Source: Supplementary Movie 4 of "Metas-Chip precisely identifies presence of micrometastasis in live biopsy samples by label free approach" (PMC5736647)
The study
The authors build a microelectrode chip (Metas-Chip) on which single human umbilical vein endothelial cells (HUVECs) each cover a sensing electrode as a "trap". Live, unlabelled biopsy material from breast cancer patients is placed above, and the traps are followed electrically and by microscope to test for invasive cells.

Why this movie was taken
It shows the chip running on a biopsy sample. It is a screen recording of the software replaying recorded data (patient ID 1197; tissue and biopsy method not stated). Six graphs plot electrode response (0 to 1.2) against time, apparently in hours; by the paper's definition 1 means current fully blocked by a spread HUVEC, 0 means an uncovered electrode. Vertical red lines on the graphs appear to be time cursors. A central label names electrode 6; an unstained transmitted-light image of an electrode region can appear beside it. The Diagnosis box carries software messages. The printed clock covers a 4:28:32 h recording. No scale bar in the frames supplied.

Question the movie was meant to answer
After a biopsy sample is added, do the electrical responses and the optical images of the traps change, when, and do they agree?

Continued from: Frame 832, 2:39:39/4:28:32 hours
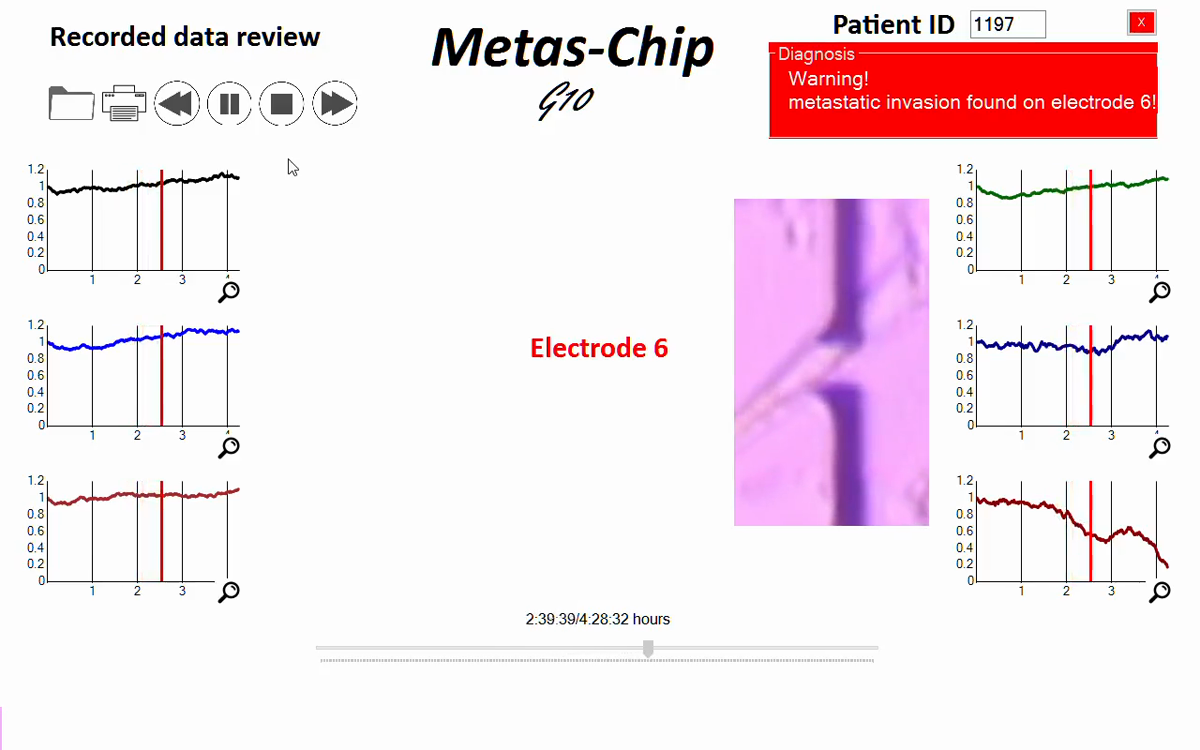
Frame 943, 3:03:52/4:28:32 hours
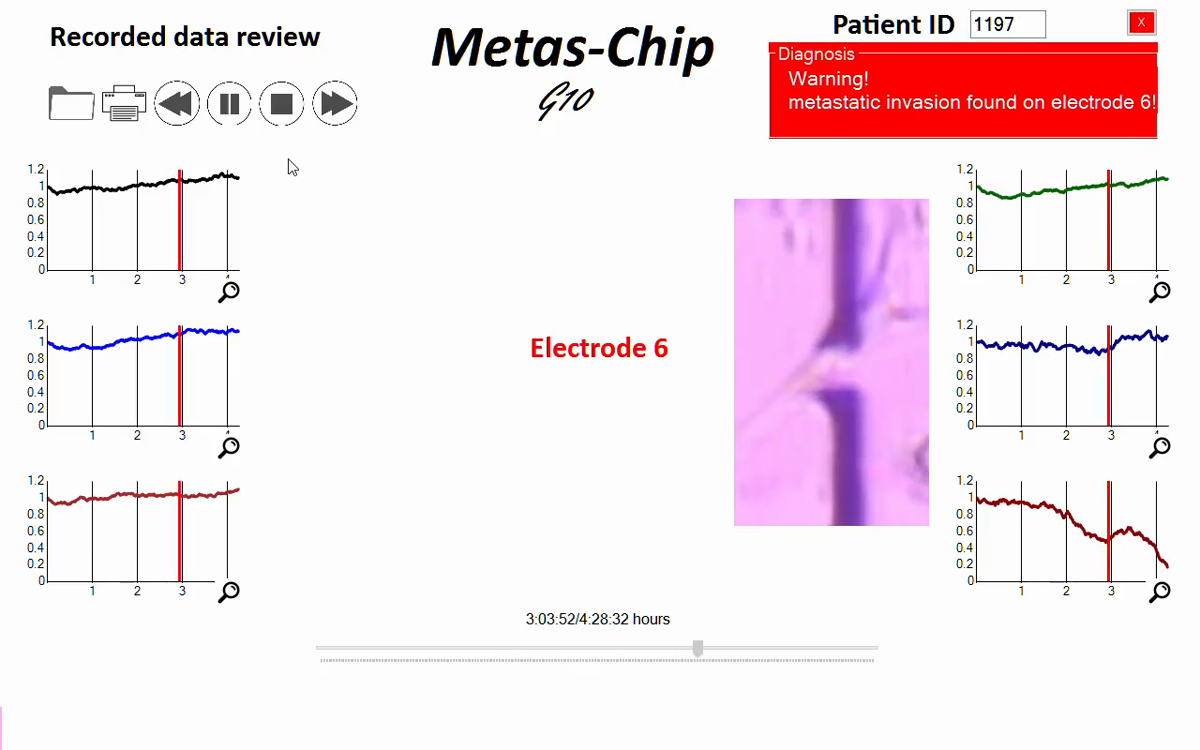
The crossing cell is drawing its rear toward the gap, and the trap's loss of seal bottoms out. Until about 2:47 the cord still reaches far from the metal. By about 2:51 its outer part has thinned to a tail, and its granular contents have moved into the gap, condensing between the tips beside the lower one by 2:56. A dark line still runs from the tail to the upper tip, so the upper hold persists. This fits actomyosin squeezing the body forward along a tail whose far end is still anchored.

The failing trace eases from about 0.55 to its trough near 0.47 at about 3:00, and is at 0.5 by 3:04. A compact body over the gap and the part on the upper arm probably shield the remaining metal.

Beyond the metal, the strand beside the upper arm steepens and leans in until it nearly lies along the arm. The sheet below it thins, leaving a small refractile spot with a fine process. A dark body also appears beside the lower arm but does not enter the gap. A migrating HUVEC and an invader remain indistinguishable by shape.

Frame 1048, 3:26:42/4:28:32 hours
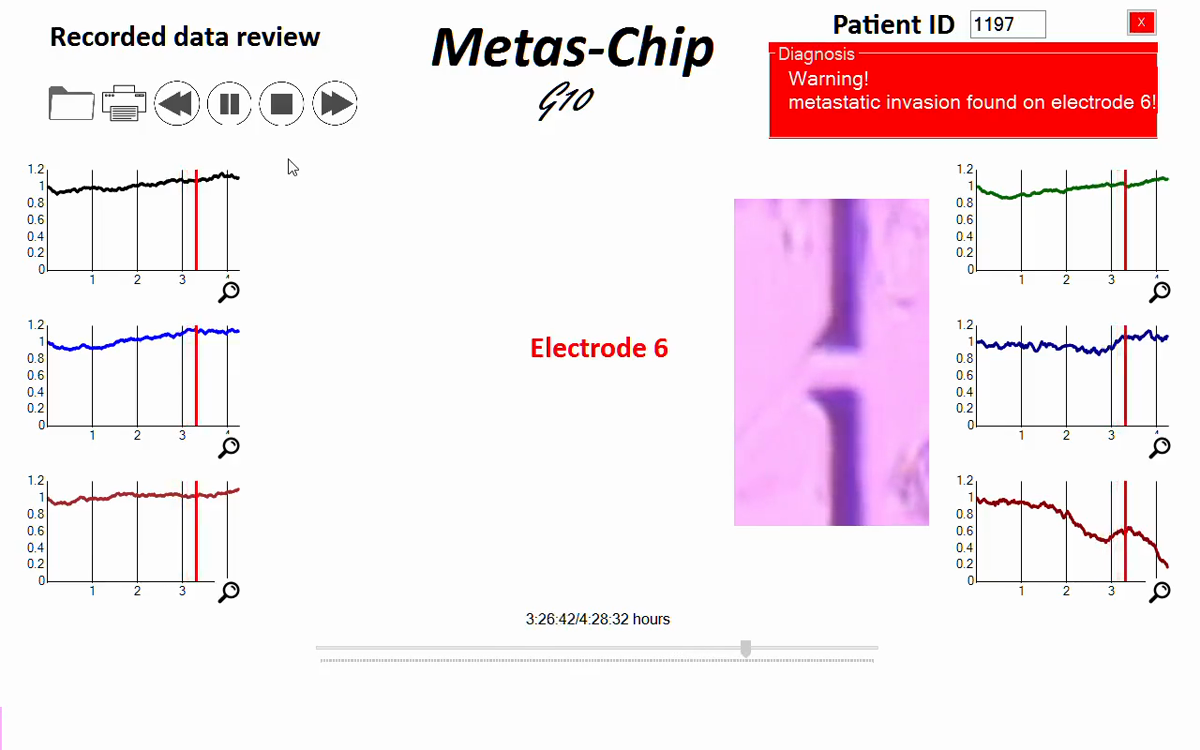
The cell moves onto the upper arm and the trap partly regains its seal. The strand beside that arm swings in and folds flat against the metal at 3:07 to 3:11, widening the arm's outline by about a third. The granular material leaves the gap by about 3:16. Behind it a thin fibre still runs from the upper tip to the old outer end, growing faint by 3:26: a tail left stretched between the body and its last distant adhesion.

The failing trace climbs from about 0.5 to 0.6 over the same minutes, so image and current agree if this arm is part of the sensing metal: a cell pressed against it would cover it again. The extra width shrinks by 3:26 but does not vanish, perhaps because the cell slides over the opaque metal and is hidden. Another trap rises by about 0.1 at the same time, so a shared electrical drift may contribute.

Near the lower arm, a neighbouring cell with a looped, ruffled outline comes into view and retreats toward the edge without reaching the gap.

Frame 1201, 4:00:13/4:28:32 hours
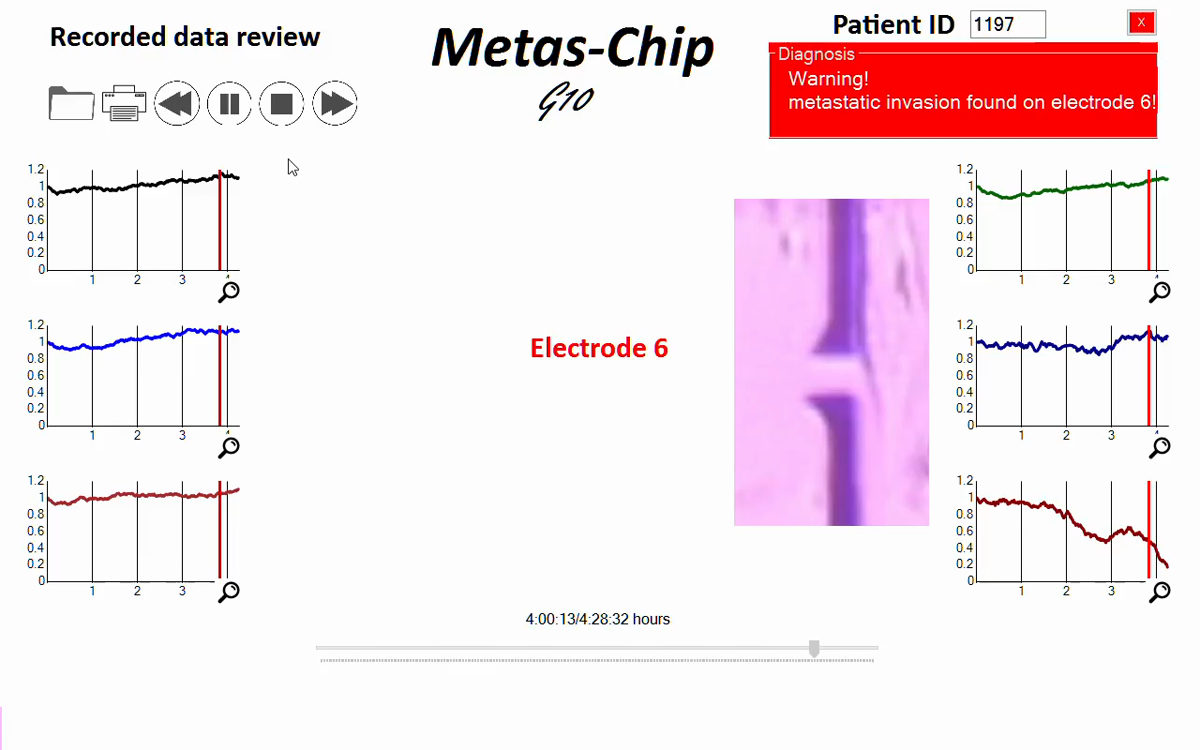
The trap gives way again as the cell lets go of its last hold on the far side and pulls its tail through the gap. The faint fibre persists until about 3:42. Then its outer end detaches and gathers into a granular knob that recoils toward the upper tip from about 3:43. By 3:48 to 3:49 it enters the gap, and by about 3:52 it has come out on the opposite side. The passage takes about nine minutes and can be followed step by step. It fits rear release followed by elastic and actomyosin recoil, completing the cell's crossing from the lower arm to the upper.

As the tail arrives, the upper arm's outline thickens again, and by 4:00 a long strand lies along that arm and past the gap. This is probably the same cell, now stretched along the metal.

Coverage peaks near 0.63 at about 3:32, is still 0.56 at 3:49, and falls to about 0.47 by 4:00, so the new loss follows the tail's departure. No second cell is needed to explain this passage, although a neighbour pulling from beyond the view cannot be excluded.

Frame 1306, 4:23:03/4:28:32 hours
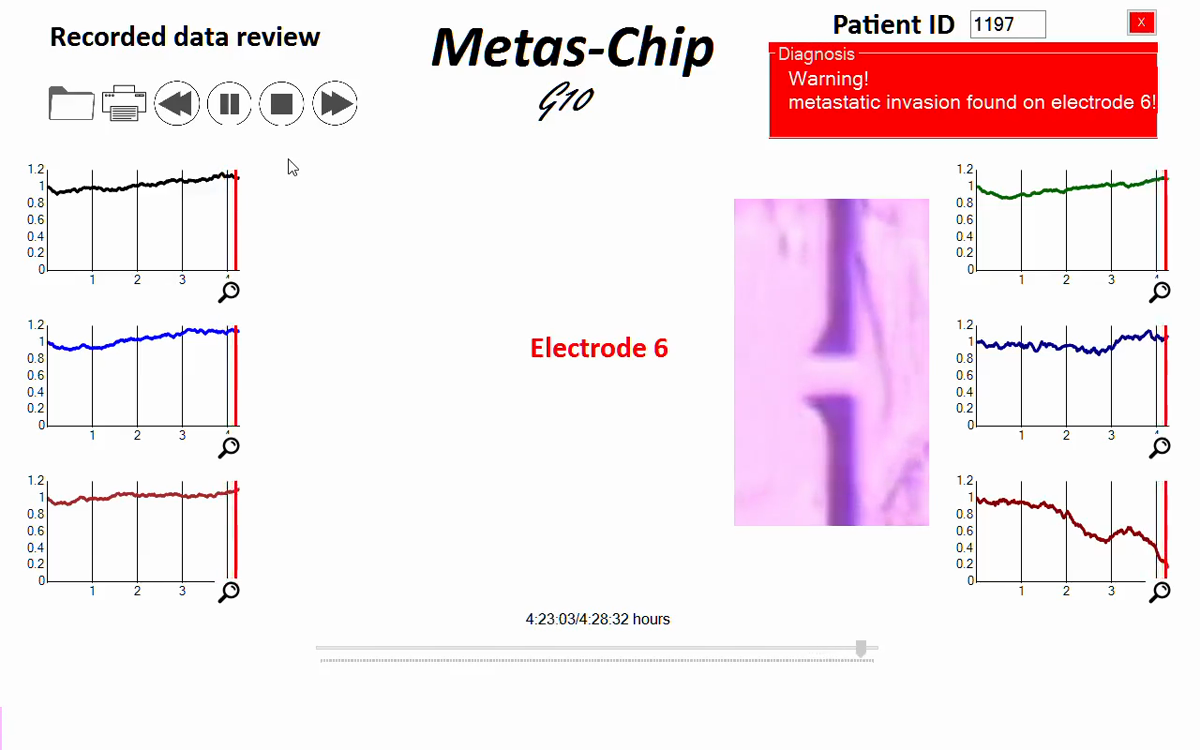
Electrode 6 is now almost fully uncovered, as the cell that crossed the gap peels off the upper arm. Its long strand separates from the metal at its lower end first and stands clear of the upper tip by about 4:11. It keeps drifting outward and bows by 4:23, still joined higher up the arm. The failing trace drops from about 0.47 to 0.2, steepest around 4:10 to 4:15, so optical and electrical loss coincide closely. The other five traps stay between about 1.03 and 1.14, which makes shared drift or general poisoning unlikely.

Adhesions along the strand have probably given way from the gap upward, letting tension pull it off with any thin sheet that still shielded the metal. With the lower arm left earlier and the upper arm now freed, little cell remains on this pair. If the strand is the trap HUVEC, it has left its electrode by migration and retraction; if it is an invader, the HUVEC's own departure went unseen. The image supports displacement but does not identify the cause.

A ruffled, looped cell returns beside the lower arm by about 4:03 but never reaches the gap, so it is unlikely to drive this loss by contact.

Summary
Each trap is one HUVEC whose adherent, insulating membrane blocks current, so losing contact uncovers the electrode and lowers its response. Five traps ended between 1.05 and 1.12. One, probably electrode 6, failed in steps that follow a cell crossing the electrode pair. At first, outlines flank both sides of the lower arm and the response is 0.9 to 0.95. The two margins draw back together, turn together at about 1:13 and advance together to the gap, so they are probably one cell straddling the metal. From 1:46 to 1:49 it lurches into the gap and its rear starts to let go (0.85). At about 2:10 its rear snaps up to the lower tip (0.77). It then bridges to the upper arm as a taut cord (0.55 at 2:39; trough 0.47 at about 3:00). It folds against the upper arm from 3:07 as the response recovers to about 0.63 by 3:32. Its tail recoils through the gap from 3:43 to 3:52, and it peels off the upper arm by 4:23 (0.2). Rear adhesion release and actomyosin contraction probably drove these steps; a neighbour may have triggered them.

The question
Partly answered. One of six responses changes clearly, from about 1:45, and the image changes with it: at 1:46–1:51, 2:10–2:39, 3:07–3:26, 3:49–4:00 and 4:05–4:23. The partial recovery also agrees if the upper arm is part of the sensing metal, which is an inference. The optical change starts earlier: the cell's margins advance from 1:13, half an hour before the main fall. An empty gap says little about coverage, because HUVECs are captured on the arms in the group's capture movie, and opaque metal hides the cell on it. The five stable traps are not reliably imaged, and linking image to trace is an inference. The time of biopsy addition is unmarked, no control is shown in this movie and cells are unlabelled. Displacement is supported; invasion by cancer cells is not demonstrated, because a trap HUVEC walking off its electrode would look the same.

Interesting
First, the trap may have failed by migration rather than collapse. In the group's malignant-aspirate movie, an invaded HUVEC blebs and shrinks in place; here a cell elongates and crosses from one arm to the other. Confidence is moderate for one crossing cell, low for its identity. Differently labelled HUVECs and biopsy cells, with benign-tissue and no-biopsy controls, would show how often traps walk away unprovoked.

Second, a rounded cell touched the slender margin from about 0:26 and stayed near it, and a ruffled cell lay against the lower arm from 1:36 to 1:53, spanning the first loss. Melanoma cells can push brain endothelial cells aside within one to three hours (PMC6627833), so contact could have started the move. Confidence is low: this is one trap. Adding labelled malignant or benign cells at known times would test whether contact precedes departure.

Third, coverage fell and partly returned in step with rear release and re-contact on the other arm. Abrupt rear release is known in fibroblasts (PMC10881163). Confidence is moderate, though another trap rose during the recovery and drift is possible. A membrane-labelled HUVEC imaged at the metal surface, with a cell-free reference electrode and with or without a ROCK inhibitor, would separate re-covering from drift and show whether contraction is needed.

